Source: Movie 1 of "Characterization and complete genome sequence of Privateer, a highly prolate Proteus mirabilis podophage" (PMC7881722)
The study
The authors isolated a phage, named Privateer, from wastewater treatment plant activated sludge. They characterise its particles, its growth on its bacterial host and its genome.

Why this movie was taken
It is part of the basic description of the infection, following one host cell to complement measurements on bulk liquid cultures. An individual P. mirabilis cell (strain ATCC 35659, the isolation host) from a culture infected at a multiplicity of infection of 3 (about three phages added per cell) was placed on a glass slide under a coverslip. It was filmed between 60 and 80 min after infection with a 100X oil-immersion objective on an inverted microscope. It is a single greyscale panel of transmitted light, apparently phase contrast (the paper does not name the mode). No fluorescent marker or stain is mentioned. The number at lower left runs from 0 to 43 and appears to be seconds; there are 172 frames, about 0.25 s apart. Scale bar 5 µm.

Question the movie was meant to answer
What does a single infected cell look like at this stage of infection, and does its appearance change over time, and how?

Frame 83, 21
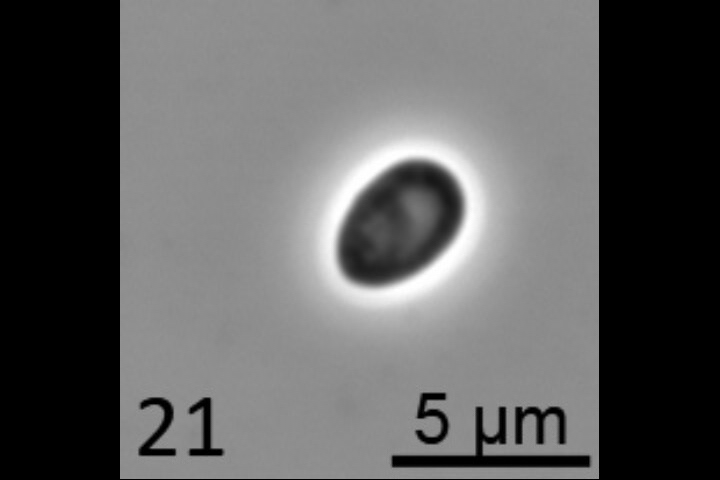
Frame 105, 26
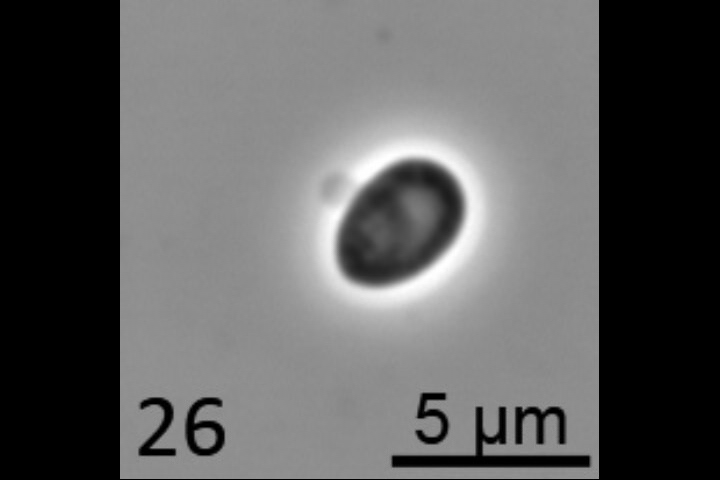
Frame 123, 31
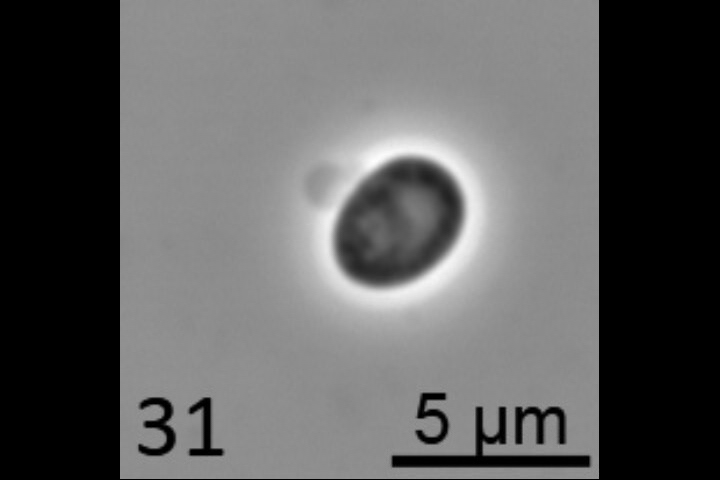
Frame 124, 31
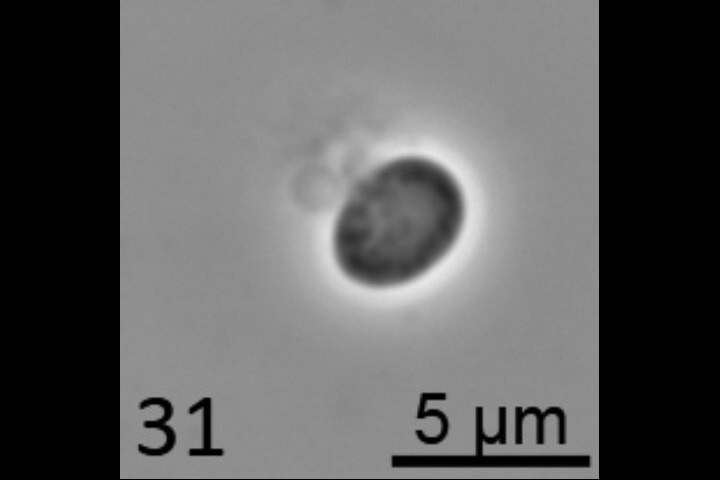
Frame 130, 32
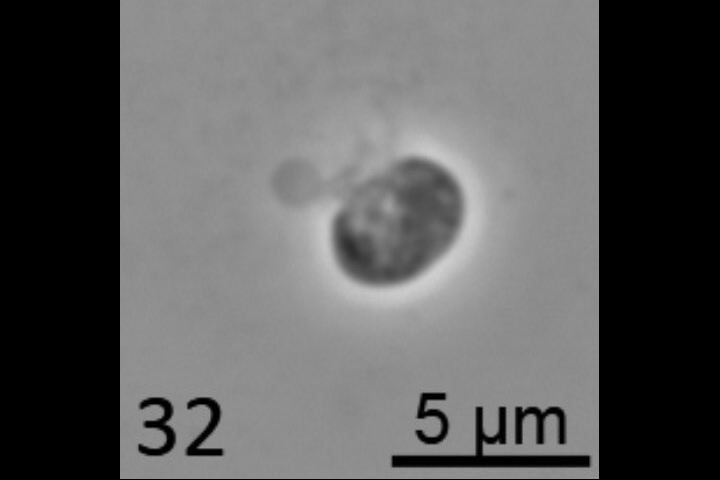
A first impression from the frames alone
A flank bleb marks the rupture site about 9 s ahead, but the bleb itself survives. Frames show a bleb appearing at clock 22-23 on the flank, growing to about 1.2 µm, and the envelope opening at clock 31 beside it. The bleb remains an intact round vesicle through the burst while the plume leaves next to it. Inference: the bare membrane of the bleb was not the weakest element; the rim of the wall gap or the bleb neck tore. Local endolysin attack below a holin lesion could set such a site. The site is lateral, whereas bursting in lambda-infected E. coli is mostly at a pole.

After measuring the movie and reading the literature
Blister on infected bacterium marks where it bursts
In two of three filmed virus-infected bacteria a small blister swelled on the cell's side seconds before the cell wall first broke beside it, and in one of the two the blister seemed to drift away whole.

No test of mechanism was possible: there is no label for membrane, wall or holin, no mutant, no uninfected control and no faster film. What follows is what can be seen in three cells, then what is inferred.

The main cell, already short and oval, widens for about 18 s before it bursts, its short axis rising from 91 to 103 px at nearly constant length. From about frame 70 a sub-pixel bump rises at 207-219 degrees, to 0.40 px at frame 88 against a scatter of 0.025. A bleb appears there at frame 90 and grows from 0.39 to 1.40 µm. The cell opens between frames 123 and 124, 8.6 s later. In the first burst frame the rim loss is weak and not sharply local; one frame later it is clear at 213-228 degrees, next to the bleb at 206-209. A 1.46 µm round vesicle is displaced 0.39 µm outward in that first frame and remains to the end, its edge fading late.

A bleb near the first tear occurs in 2 of 3 cells. In movie 3 it appears at frame 94 and the wall first breaks at frame 104, deepest at the bleb but over a wide arc. That cell also has a polar nub that never tears and a second opening without a bleb. Movie 2 has no bleb. Counted by opening, 2 of 4 had a bleb. Because tears are wide, chance agreement is about 2-3% by a rough, post hoc estimate, so coincidence is not excluded. Survival is seen for 1 of 2 torn blebs; movie 3's bleb vanishes from its place.

The strength argument fails as stated. After the burst the vesicle interior is 137-138 against 142 for the medium, the intact core being about 80-90. It holds dilute fluid, perhaps within an outer-membrane hernia under little tension, so its survival says little about which element was weakest. Contrast halves across the burst, so resealing within 0.25 s remains possible.

The source paper's passages and Figs 1-2 do not report this. The nearest work, on lambda (PMC10865782), already uses blebs to mark hole sites and links holin rafts to lysis sites, with leakage about 13 s before blowout. T4 and T7 show rounding, mid-cell lysis and blebs. What is left is a lateral bleb near the tear in an untreated infection, and one bleb apparently cast off whole.

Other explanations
(1) Rupture and resealing within one 0.25 s frame, so the later vesicle is new (about 17%). For: membranes form round vesicles after explosive lysis (PMC8289217, PMC4834629); contrast against a mirror point halves, -28 to -14, across the burst; movie 3's bleb did not visibly survive. Against: same roundness, 1.40 to 1.46 µm, continuous outward path; halo collapse alone could lower contrast.
(2) Cytoplasm-filled bulge under turgor, as with beta-lactams (about 10%). For: steady growth at one spot. Against: interior nearly as light as medium.
(3) Coincidence of bleb and tear (about 13%). For: tears are wide. A rough post hoc estimate gives about 0.08 for the main cell and 0.22 (one bleb) to 0.39 (either of two) for movie 3, so about 2-3% jointly, before counting movie 2 and the bleb-free second opening. Against: the tear minimum lies close to the bleb in both cells.
(4) Coverslip pressure or attached debris (about 5%). For: a particle passes at frames 121-123. Against: the bleb grows steadily at a spot that bumped beforehand. Pressure may still help choose the site.

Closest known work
NEAREST: PMC10865782 (opened), lambda in E. coli. Same: blebs before lysis used to mark hole sites, holin rafts correlated with the lysis site in 65% of cells, sidewall blebs and rupture occur, permeabilisation about 13 s before blowout. Differs: mostly polar; blebs were in EDTA-treated spanin mutants. Left as new: a lateral bleb near the first tear in an untreated, spanin-encoding phage infection (2 of 3 cells), and one bleb followed apparently whole through the burst (1 cell).
PMC8289217 (opened), T4 and T7: mid-cell lysis, rounding before lysis (90% for T7), blebs on intact infected cells, vesicles after bursts. Differs: bleb and tear sites not linked in the parts read.
PMC4834629 (opened), P. aeruginosa: rounding, then vesicles from fragments after the burst, no blebs before.
PMC8372035 (opened), beta-lactam bulges: the model has the bulge itself yield; no phage.
PMC7969764 (abstract only), T4: about 300 nm envelope lesions in anchored cells.

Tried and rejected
Least-squares circle fits drifted into the cell after about frame 106 and lost the vesicle after the burst; sector-gradient tracking replaced them. An earlier statement that chance was below 1% is withdrawn after allowing for tear width. The automatic dark-spot search for movie 3's lower bleb mostly hit its window edge, so its fate is judged from the enlarged frames. Movie 3 has a brightness or focus step at frames 97-98; the bleb was already visible at frames 94-96, but its later darkening includes that step. Lateral site as unusual: rejected, since sidewall, mid-cell and rounded-cell lysis are documented. Bleb as a general predictor: rejected by movie 2, the polar nub and the second opening in movie 3. Spot above the bleb at frames 121-123 as a second bleb: moving debris. Brief shrinkage in movie 2 not pursued; focus may contribute.

